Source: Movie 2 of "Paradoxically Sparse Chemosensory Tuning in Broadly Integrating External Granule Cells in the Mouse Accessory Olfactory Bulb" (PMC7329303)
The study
The authors use an ex vivo preparation of adult mouse tissue in which the vomeronasal organ (VNO) stays connected to the AOB. They deliver chemical cues to the VNO and record calcium signals in genetically defined AOB cell types to compare their chemosensory tuning.

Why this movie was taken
It shows the recordings from juxtaglomerular cells (JGCs), GABAergic interneurons of the glomerular layer. Gad2-IRES-Cre mice were injected in the AOB with a Cre-dependent AAV9 carrying the calcium sensor GCaMP6f (green, brighter when calcium rises); the few red-orange specks are not explained. Single 2-photon view, acquired at 30 frames per second and played at 18X speed; no clock is printed. Scale bar 50 µm. In the study, each trial has 1 s of Ringer's flush, 8 s of stimulus and 11 s of flush; stimuli are diluted mouse urine, fecal extract, single sulfated steroids or vehicle, in randomized order. Which stimulus is on at a given frame is not marked.

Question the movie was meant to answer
Does calcium change in Gad2+ cells and their processes during VNO stimulation, and if so where and in what temporal pattern?

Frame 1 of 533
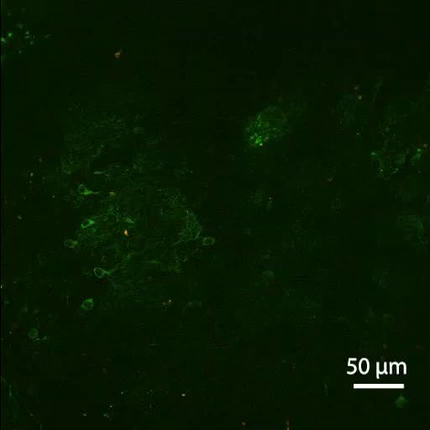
The juxtaglomerular cells here are close to rest, with low GCaMP6f fluorescence in most cell bodies and processes. These GABAergic interneurons border AOB glomeruli, where vomeronasal sensory axons release glutamate onto mitral cell dendrites. From other work on the olfactory bulb, juxtaglomerular cells are excited by sensory axons directly or through the principal cells' dendrites, and their GABA restrains both sensory terminals and principal cells.

Several small somata, roughly 10 µm across, appear as rings because the sensor is largely kept out of the nucleus. Some send a single process inward to a fine, speckled neuropil, probably their dendritic tufts within one or more glomeruli. A separate compact tuft, about 40 µm wide, is brighter, as are a few somata. One frame cannot say whether these have higher calcium or simply more sensor, and dim or unlabelled cells may be hidden in the dark areas between.

The experiment will drive the intact VNO with urine, fecal extract or sulfated steroids. Each cue should activate only sensory neurons with matching receptors, so the test is whether calcium then rises in particular tufts, in whole cells, or broadly across the glomerular layer, and how long it lasts.

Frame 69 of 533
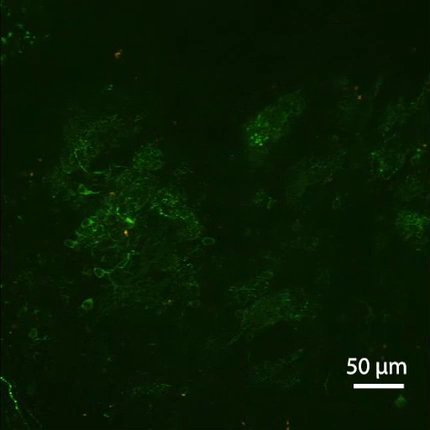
The juxtaglomerular cells now raise calcium in brief, patchy episodes, mostly in their tufts, and some of this comes before any cue. About 8 s into the recording, with no label shown, a round tuft beside the large cluster roughly doubles its GCaMP6f signal and fades, so glomeruli here are active on their own or from residual input.

Around A6940 (epitestosterone sulfate, PMC4919516), several nearly invisible tufts far from the cluster brighten late in the label and fade within seconds, so their low starting signal partly reflected low calcium, not missing sensor. Around MeOH, the solvent used for most of these steroid stocks in related work, the same distant tufts rise again to about the same peak. The round tuft and the cluster's neuropil join, and a thin beaded process away from the cluster lights up as the label appears.

Most ring-like somata change little, suggesting synaptic calcium entry local to the tufts; one at the cluster's edge gains modestly in both episodes. Because vehicle matches the first episode, the distant tufts' rise cannot be credited to the steroid. Spontaneous glomerular activity, a flow or solvent effect, or lingering input could each explain it; repeated trials are needed.

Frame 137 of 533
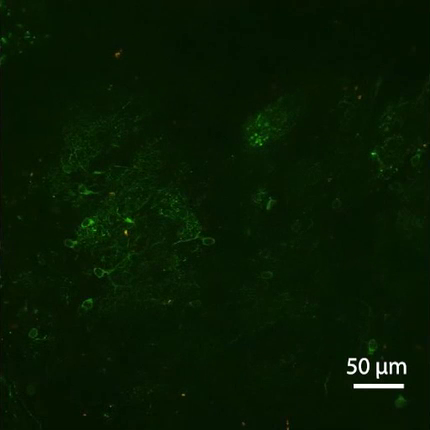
The juxtaglomerular tufts return toward rest after the vehicle-period episode, then respond around P3817, probably a pregnane steroid sulfate. The beaded process and several outlying tufts dim first. The round tuft beside the cluster rises while the P3817 label is shown; the cluster itself, especially an arc of neuropil along one edge, peaks about 2 s after it disappears and decays over seconds. Such a lag fits cue delivery, receptor transduction and slow GCaMP6f kinetics, so a peak just after a label can still belong to that stimulus.

As the arc fades, a ring-like soma far from the cluster brightens for about 12 s, from the end of the P3817 label until E1050 begins. Under E1050 (estradiol disulfate, PMC4501179) the cluster's rise is weak, and two other distant somata brighten instead, one of them next to a small outlying tuft. This refines the earlier note: some somata do gain calcium, probably when input drives them to spike, and each follows its own time course.

The arc was also active around vehicle, so P3817 selectivity remains unproven. The compact tuft stays bright throughout, with one brief rise of about 15% before P3817, suggesting high resting calcium or sensor content.

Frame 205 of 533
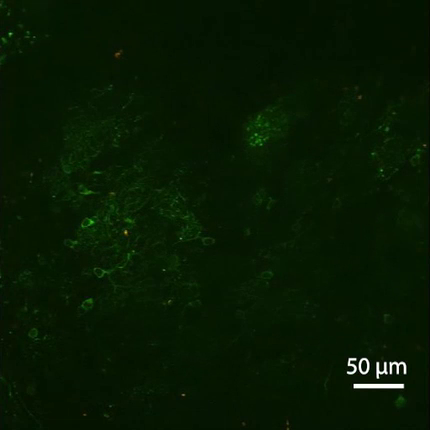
The juxtaglomerular cells now respond in different subsets rather than rising together. About 3 s after the FUrine label (presumably female urine) appears, a nearly invisible branched process at the cluster's outer margin brightens sharply, as does a distant soma with hazy neuropil beside it. Both keep rising until a few seconds after the label ends. Their shared onset during delivery makes a urine response plausible. This soma is not one of those that stood out around E1050, which have dimmed.

Most of the cluster stays low until about 5 s after the label, when its neuropil and a ring-like soma at its edge rise briefly together. That soma surges again, higher, reaching its peak about a second before E4105 is labelled, and then decays through the label. Its second surge is therefore probably spontaneous firing or late input rather than an E4105 response, unless the label lags delivery.

Under E4105, probably a sulfated estrogen, one lobe of the cluster brightens as a dense tuft about 4 s into the label, while the arc prominent after P3817 barely changes. The lobe probably samples a glomerulus with different vomeronasal input from the arc. It has since declined, and with one trial each, spontaneous activity remains possible.

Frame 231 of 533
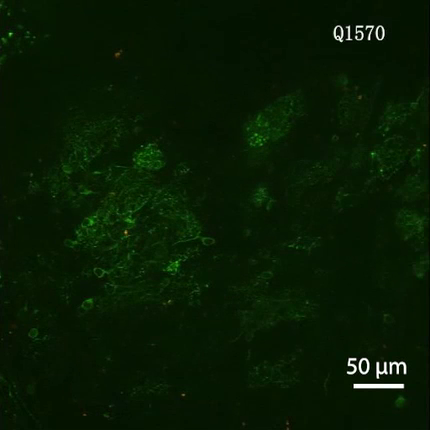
The juxtaglomerular cells first relax, then show their most widespread response so far, under Q1570 (probably sulfated corticosterone). The edge soma and a nearby process raised around E4105 dim. A modest rise in the cluster's outer neuropil, peaking before the label, mostly subsides, so some activity is not tied to this cue.

Once Q1570 appears, a nearly invisible round tuft beside the cluster brightens first, then a small knot at the opposite margin, the cluster neuropil and many faint distant tufts. Most ring-like somata change little, again suggesting calcium entry through synaptic excitation local to the tufts. In other work, glucocorticoid sulfates strongly drive vomeronasal neurons, which could recruit several glomeruli; lateral excitation or a flow effect could also spread activity. The staggered onsets may reflect different input strengths or timing.

The compact tuft noted earlier is not static: its dim extension had begun brightening before Q1570, exposing a larger elongated tuft.

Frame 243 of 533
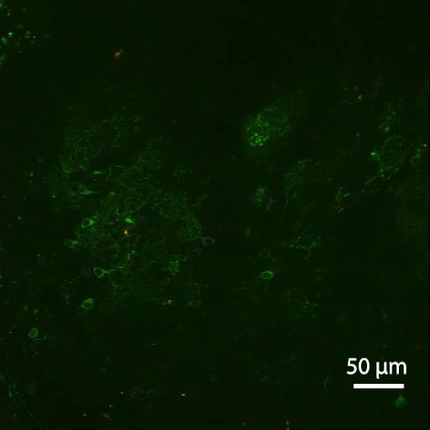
The juxtaglomerular cells switch off in sequence, so the Q1570-period response is transient and differs between tufts. The round tuft that led the response fades while the label is still shown, as do many faint distant tufts. The large cluster's neuropil outlasts them; its outer lobe strengthens just before the label disappears, and the cluster then declines. The knot at its margin also fades late. Because all these cells carry the same sensor, such different decays probably reflect brief versus sustained input, perhaps shaped by adaptation or inhibition, more than GCaMP6f kinetics alone.

As the tufts fade, a ring-like soma far from the cluster brightens after the label disappears and stays bright. A dim tuft and a thin branched process elsewhere also become clearer. This soma is probably spiking, but delayed drive, release from inhibition and spontaneous activity remain possible.

The elongated tuft loses its extension's signal but keeps bright puncta at one end, so its resting signal is concentrated there.

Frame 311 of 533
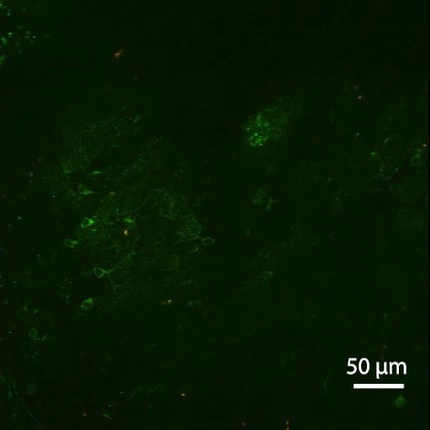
The juxtaglomerular cells show weaker, loosely timed activity around P3865 (probably another pregnane sulfate), then settle near rest after P8168. The distant soma that lit after Q1570 has already dimmed, so its signal was transient too. The cluster's outer lobe strengthens before P3865 appears, so that rise is probably late Q1570 drive or spontaneous activity.

While the P3865 label is shown, the round tuft between the outer lobe and the arc slowly doubles its signal, then fades after the label ends. The arc rises about 4-5 s after the label, and again about 12 s after it. That second rise comes too late to assign to P3865, although the arc also peaked after P3817.

The late rise is shared: the arc, neighbouring neuropil, a small outlying tuft and the soma at the cluster's edge all brighten within a few seconds just before P8168 is labelled. The soma jumps about 2 s ahead of the label, then holds its calcium into P8168 while the arc declines. It is the cell active around FUrine and E4105, where its larger surge also preceded the label. Together these favour spontaneous or network-driven bursts, probably with spiking, over a response to P8168, although a lagging label could hide a cue response.

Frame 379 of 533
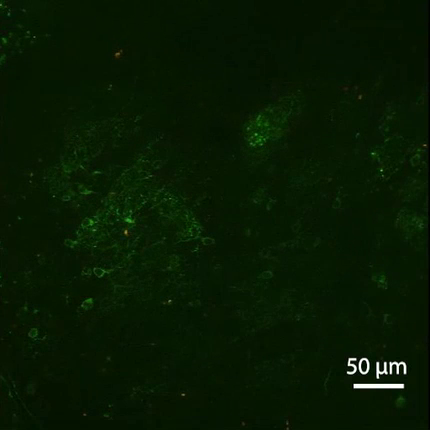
The juxtaglomerular cells respond to Q3910 (hydrocortisone sulfate, PMC4919516) with a sharp, mostly local calcium rise. Within about 3 s of the label, the round tuft between the outer lobe and the arc quadruples its signal, about as strongly as around Q1570, and the small knot at the cluster's opposite margin rises with it. A small cell at the margin also brightens, while distant tufts gain far less than around Q1570. These two glucocorticoid sulfates drive this tuft more strongly than any other steroid or vehicle so far, so shared receptor input is plausible.

About 4-5 s after Q3910 disappears, the arc and adjoining neuropil flare together for about 3 s. A compact tuft outside the cluster peaks next, and the ring-like cell at the arc's end brightens along its inward process, peaking about 5 s after the arc. That cell probably feeds the arc, with calcium rising first in the tuft. The flare could be delayed input, an offset response such as main olfactory bulb juxtaglomerular cells show (PMC3578271), or spontaneous.

Under E0893 (an estradiol sulfate), the round tuft, the arc and a large distant tuft rise only weakly and soon fade. The soma active around P8168 has dimmed.

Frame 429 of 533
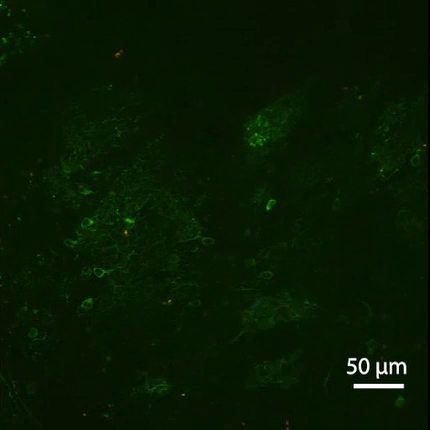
The juxtaglomerular cells respond around A7864 (an androgen disulfate, PMC4501179) with a brief rise in some tufts and longer rises in three somata well outside the cluster. The outer lobe and several outlying tufts brighten and fade 5-6 s before the label, so that activity precedes this cue. As the label appears, the round tuft between lobe and arc rises moderately, with a small cell at the margin, and fades within seconds.

Two distant somata brighten at the same moment, and a third follows about 3 s later. The third fades within several seconds of the label's end and the second within about 15 s, but the one beside the small outlying tuft stays bright for over 20 s, longer than GCaMP6f decay alone would allow. It may still be spiking or holding a plateau potential, as some accessory bulb juxtaglomerular cells do (PMC6712203). The first two are the cells that rose around E1050. E1050 and A7864 are both 3,17-diol disulfates and activate a common vomeronasal receptor, V1rj2 (PMC4501179), so shared receptor input probably drives them.

Now, with no label shown, three faint tufts far from the cluster brighten abruptly together. They also rose around A6940 and vehicle. This could be spontaneous activity or a new cue whose label lags.

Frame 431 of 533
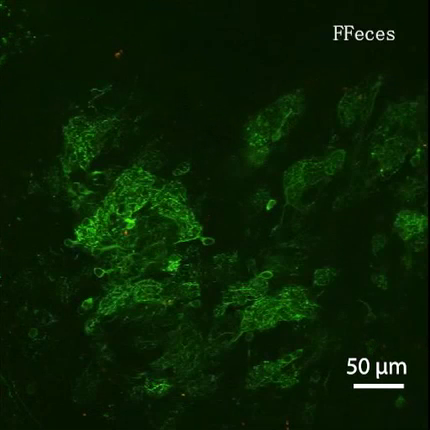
The juxtaglomerular cells now respond together to FFeces, presumably female fecal extract, in their broadest activation yet. In about a second, tufts outside the large cluster rise first, then the cluster's neuropil and arc, with the outer lobe close behind. An elongated tuft with a thin process emerges from near-darkness, as does neuropil below the cluster. Fecal extract is a mixture, and its bile acids are natural ligands of this system that excite many accessory bulb neurons (PMC4919516), so many glomeruli are probably driven at once. Dark gaps still separate the tufts, favouring glomerulus-confined input over a diffuse flow effect.

Ring-like somata at the arc's end and beside a distant tuft also brighten, suggesting that strong tuft input now spreads calcium to some cell bodies, perhaps with spiking. The soma active since A7864 gains about a third on its already high level, so it joins this response and its sensor was not saturated.

The three tufts that rose just before the label lead this recruitment, so their rise was probably the response's start, with the label lagging delivery by a second or so. Small rises just before other labels may have the same cause.

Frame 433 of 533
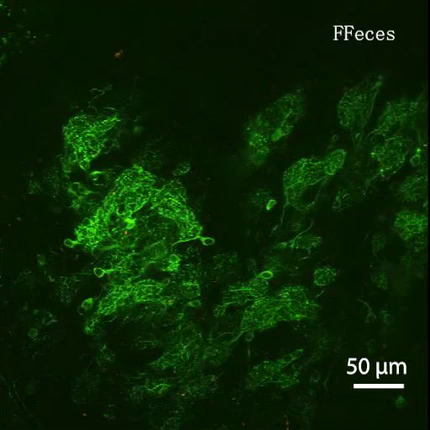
The juxtaglomerular cells are still recruiting under FFeces, and over about a second calcium spreads from the tufts into more cell bodies. The outer lobe and cluster neuropil, already bright, climb further and fill in, and the neuropil below the cluster strengthens. Ring-like somata at the cluster's margin, including one that was dim beside an already bright tuft, then brighten along with their inward processes. This order fits synaptic drive starting in the tuft and reaching the soma, probably through spiking, although a soma's larger volume could also slow its calcium rise.

Tufts far from the cluster also strengthen, and a thin branched process emerges from near-darkness. Meanwhile some early responders level off or dim slightly, including a small tuft below the cluster, so glomerular inputs probably differ in timing or adaptation. A single flow artefact would not readily produce such opposite changes. The soma active since A7864 climbs again, by roughly a fifth, so fecal cues add drive to a cell that was already active.

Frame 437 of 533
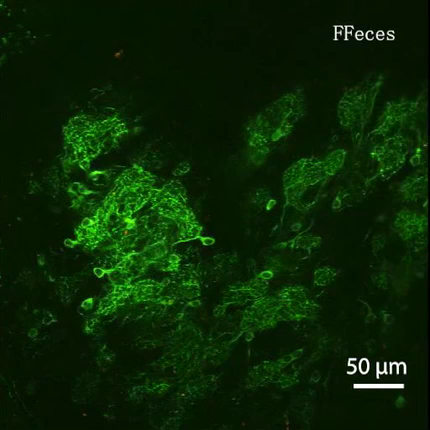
The juxtaglomerular response to FFeces is reaching a plateau in many tufts, while calcium continues to rise in cell bodies. Over about two seconds, the arc and most distant tufts change little, but the outer lobe still fills in along one side, as does the neuropil at the cluster's lower edge. Ring-like somata at the cluster's margin brighten further, and others emerge from near-darkness within the cluster and beside distant tufts. Their later rise supports the tuft-to-soma order noted earlier, probably as sustained synaptic input brings more cells to spiking, although slower somatic calcium accumulation or a slight focus shift could contribute.

The neuropil below the cluster, which strengthened earlier, is already dimming while the label remains. Its input may be adapting, or GABA released by the recruited interneurons may be restraining the sensory terminals there; the sensor cannot separate these. The soma active since A7864 has levelled off, together with the tufts rather than with the still-rising marginal somata, perhaps because it started from a higher calcium level.

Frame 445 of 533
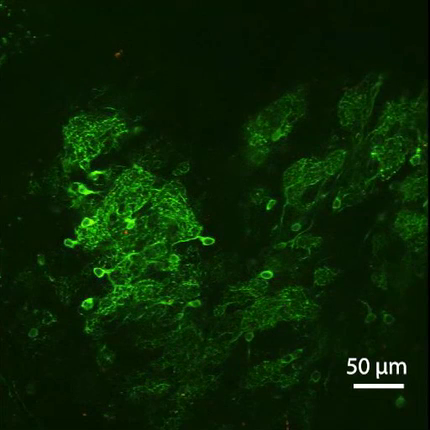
The juxtaglomerular cells shift from tuft-dominated to soma-dominated calcium as the FFeces response wanes. Over roughly five seconds, the neuropil below the cluster, the cluster's lower part and the neighbouring large tuft dim by about a sixth, starting while the label is still shown. The outer lobe and arc fade by about a tenth. Meanwhile ring-like somata along the cluster's margin keep gaining calcium. The slowest, beside the outer lobe, nearly doubles, well after its neighbouring tuft has peaked, and several dim somata beside distant tufts become clearer.

The tufts are probably losing synaptic drive through adaptation, cue washout or GABAergic restraint of the sensory terminals. Slow clearance alone would hold a soma steady but not raise it, so these cells are probably still spiking or receiving calcium, although the larger somatic volume and the sensor also slow the rise. Opposite changes in neighbouring compartments argue against a general brightness or focus change.

The soma active since A7864 is an exception: it peaks with the tufts and now dims, so somatic time courses differ between cells.

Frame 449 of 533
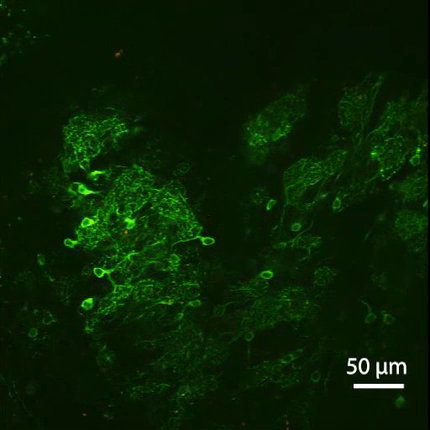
The juxtaglomerular cells continue to recover after FFeces, with calcium falling faster in the tufts than in most cell bodies. Over about 2.4 seconds the large tuft beside the cluster loses about two-fifths of its signal, and a small round tuft in the cluster's lower part about a quarter. The arc and distant tufts dim by a similar fraction, the outer lobe rather less, while the neuropil below the cluster, already reduced, changes little. Glomerular inputs therefore probably differ in how long they last, or decay from different peaks.

Ring-like somata along the cluster's margin fall by less than about a tenth, and some inward processes now stand out against weaker neuropil. No new cell clearly brightens, so this looks like decay, with slow somatic calcium clearance or residual spiking both possible. Somatic persistence is not universal: the cell at the arc's end and one beside the fading large tuft each lose about a fifth. Those cells probably received briefer drive or clear calcium faster.

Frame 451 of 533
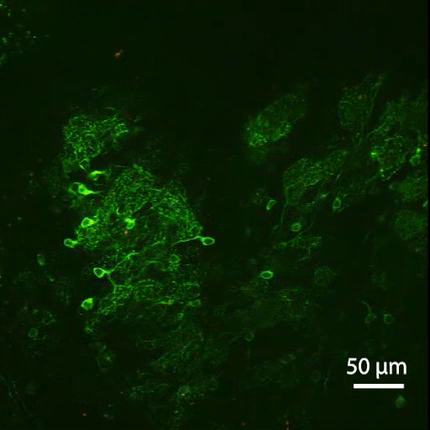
The juxtaglomerular cells keep recovering after FFeces, and over about 1.2 seconds the weaker tufts drop close to rest while the strongest tufts and many somata hold their calcium. The large tuft beside the cluster loses much of its texture, and a smaller one beyond it nearly disappears. The arc, outer lobe and distant tufts fade more slightly.

The ring-like soma next to the fading large tuft stays bright, as do those at the arc's end and along the cluster's margin. Slow somatic calcium clearance or residual spiking still fits, though a few fainter cell bodies fade with the tufts, so persistence probably depends on how strongly each cell was driven.

The faint structures vanish together in one step, which may partly be video compression, so this drop cannot time the end of glomerular input.

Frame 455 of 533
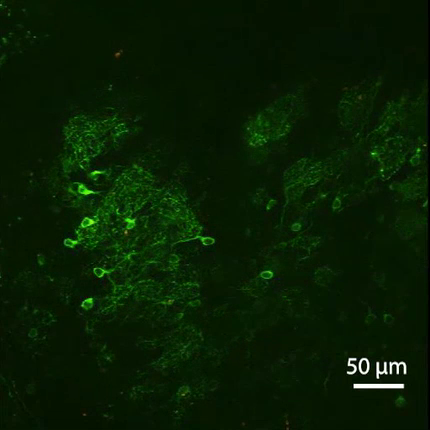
The juxtaglomerular cells keep clearing calcium after FFeces, and over about 2.4 seconds the decline reaches structures that had been holding their signal. The arc and outer lobe now fade by about a fifth, so even the most persistent glomerular input is probably ending. The elongated distant tuft loses much of its signal on one side while the other stays visible, so decay differs even within a tuft, perhaps because it contains processes of several cells.

One ring-like cell at the cluster's lower margin allows a comparison within a single neuron: its branched inward processes lose just over a quarter of their signal, while its soma loses about a fifth. The difference is small here, but thin processes have more membrane per volume and clear calcium faster, which favours slow somatic clearance over continued firing, though weak spiking remains possible.

The ring-like soma beside the faded large tuft and most somata along the cluster's margin still stand out, but a fainter cell body below that tuft nearly disappears. No new cell clearly brightens.

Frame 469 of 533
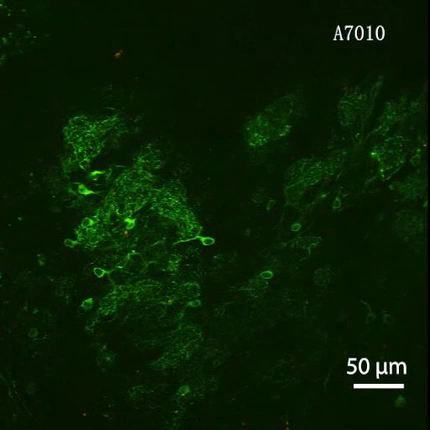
The juxtaglomerular cells finish most of their decline after FFeces, then their tufts are driven again around A7010 (testosterone sulfate, PMC4919516). For about four seconds the arc, cluster neuropil and several marginal somata keep dimming. The arc, neuropil and outer lobe then regain signal, beginning about a second before the label appears, within the label lag suspected at FFeces, and building over the next few seconds. The round tuft between them emerges from near-darkness, and a small knot in the cluster's lower neuropil, the neuropil below and the elongated distant tuft brighten too. Because this starts from a still-raised background, its size cannot be compared directly with earlier steroid responses.

Cell bodies split into two groups. The soma at the arc's end regains about a third of its signal as the arc recovers, and one between the outer lobe and the cluster rises with the neuropil, so these cells probably share the renewed input and may spike again. Most somata along the cluster's outer and lower margin end dimmer than before, fitting slow clearance with input to their tufts too weak to make them fire. Such opposite changes between neighbouring cells argue against a general brightness shift.

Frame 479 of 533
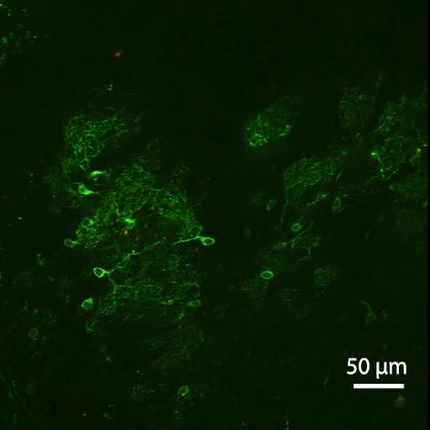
The juxtaglomerular tufts briefly hold their A7010-period calcium, then lose it over the next few seconds, starting while the label is still shown. The round tuft between the outer lobe and arc fades almost to background; the neuropil below the cluster and the distant tufts dim less. The outer lobe and arc also decline more slowly, again outlasting weaker tufts. Receptor adaptation, falling cue concentration or GABAergic restraint of the sensory terminals could each reduce the drive.

Two cells do the opposite. A ring-like soma beside the large tuft gains nearly half its signal within about a second of the current interval's start. The cell at the cluster's lower margin follows more slowly: its branched inward processes brighten, including a long thin branch reaching toward the arc, and its soma rises by over two-fifths, peaking about 3.6 s in. Soma and dendrites rising together fit delayed excitation that reached spiking, with spikes spreading back into the dendrites. These somatic peaks come after most tufts have peaked, repeating the tuft-before-soma order seen with FFeces. The soma at the arc's end changes little, so only some cells cross threshold with this weaker cue.

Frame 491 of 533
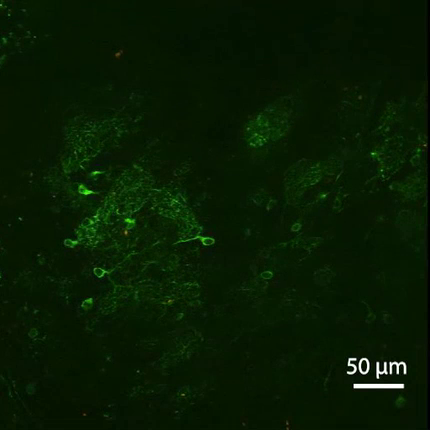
The juxtaglomerular cells mostly return toward rest after A7010, with no label shown, over about seven seconds. The ring-like cell at the cluster's lower margin loses its late rise. Its branched processes, including the long one toward the arc, dim mainly in the first two to three seconds, and its soma fades more gradually. Its excitation was therefore transient, and the faster fall in thin processes again fits their quicker calcium clearance.

Outside the cluster, the elongated tuft loses about a third of its signal and two ring-like somata below it dim, one of them by half, as does a cell body well below the cluster. These were probably still clearing calcium from FFeces or A7010.

The arc and neighbouring neuropil fluctuate without a steady fall, suggesting weak ongoing glomerular input or higher resting signal. The soma beside the outer lobe also holds a steady, high level. A small soma at the cluster's outer margin brightens modestly midway and stays brighter, perhaps through spontaneous firing. Some fine structures change sharpness, so a slight focus shift could contribute to this small rise and to some fading.

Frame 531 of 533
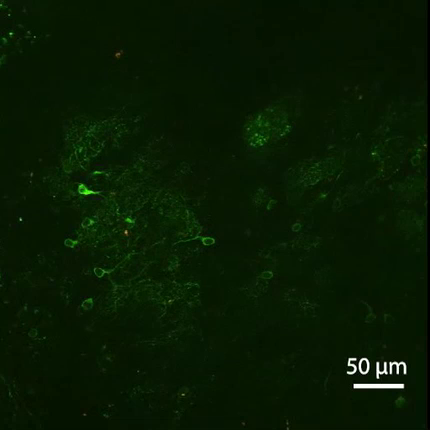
The juxtaglomerular cells respond to Mix, probably a blend of the steroids, with a staggered wave of tuft calcium, and most then settle close to rest. The round tuft between the outer lobe and arc rises first and fades while the label is still shown. The small knot in the lower neuropil and the outer lobe follow, while the arc and cluster neuropil stay strong until just after the label disappears. The round tuft is again among the first and strongest, as with Q1570 and Q3910, so the blend probably contains the glucocorticoid sulfates.

Two distant somata brighten again, including the one beside the small outlying tuft. Both also rose around E1050 and A7864, so this third joint response supports shared disulfate-steroid input. Most other somata change modestly, again favouring local calcium entry in the tufts.

The soma beside the outer lobe behaves differently. Dim before FFeces, it never recovered from that response, and during and after Mix it climbs further, with its process, as the neighbouring neuropil empties. A fixed high sensor level cannot explain this; continued firing, a plateau potential or failing calcium clearance could. Across the movie, tufts carry most cue-period calcium, but single trials and vehicle-period activity leave individual tuning unproven.

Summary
Juxtaglomerular cells are GABAergic interneurons. Vomeronasal sensory axons probably excite them, directly or through mitral cell dendrites, within glomeruli. In other olfactory bulb work, their GABA restrains sensory terminals and principal cells.

Times assume 0.6 s per movie frame. Tufts were already flickering at 8 s (frame 14), before any cue. Brief, patchy tuft episodes then accompanied steroids, urine and also vehicle: several distant tufts rose equally around A6940 (20 s, frame 35) and MeOH (38 s, frame 65). Most somata changed little, though a few lit singly. Q1570 (138 s, frame 231) gave a wider response; Q3910 (200 s, frame 334) was narrower, mainly one round tuft and a small knot. Under FFeces (from 257 s, frame 429), tufts across the field brightened within seconds, and many somata kept rising until 266 s (frame 445) while tufts already declined. A7010 (281 s, frame 469) and Mix (from 298 s, frame 497) drove tufts and a few somata again. By frame 531 most tufts were near rest, although one soma remained at over four times its level before FFeces.

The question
Yes: calcium changes in Gad2+ cells during VNO stimulation, mostly as transient rises in the tufts lasting seconds. Different tufts join, peak and fade at different times. Some activity peaks during the label (frames 231, 334) and some seconds after it (frames 104, 348). Somata are recruited broadly only with FFeces.

The movie answers where and when clearly for FFeces (frames 429–455): a staggered tuft rise, a later somatic rise, then tuft decay before most somata. For weaker cues it answers partly. Labels can lag delivery by a second or so, some rises precede labels by more (edge soma, frame 289), and vehicle-period activity (frame 65) matches one steroid episode. Single trials therefore cannot fix the tuning of individual cells. The paper's mitral cell movie, another preparation, shows almost no rise around MeOH, so vehicle does not always excite the bulb.

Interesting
1. Tufts often respond without their somata, but FFeces recruits both, with some somata peaking about 10 s after the tufts. Tufts may act as local units, releasing GABA without spikes, until strong input triggers firing. I am fairly confident of the dissociation, less so of its cause, since somata also handle calcium more slowly. Test: paired somatic recording and tuft imaging, with sodium channels blocked.

2. Some responses follow steroid chemistry. One round tuft rose about twice as much with Q1570, Q3910 and Mix as with vehicle, P3817, P3865 or A7864. Two distant somata rose together around E1050, A7864 and Mix (frames 135, 400, 508); E1050 and A7864 are both 3,17-diol disulfates that activate the receptor V1rj2 (PMC4501179). Confidence is moderate for the repeated recruitment, low for tuning. Test: randomized repeats with vehicle, imaging sensory terminals alongside.

3. Single somata sometimes held calcium far longer than nearby tufts, as after A7864 (frame 429) and, for a minute after FFeces, beside the outer lobe (frame 531). Some accessory bulb juxtaglomerular cells produce plateau potentials, though those were enriched among calretinin-labelled cells rather than Gad2-labelled ones (PMC6712203). Unhealthy cells are the main alternative. Confidence is low. Test: targeted patch recording, then morphology and marker staining.

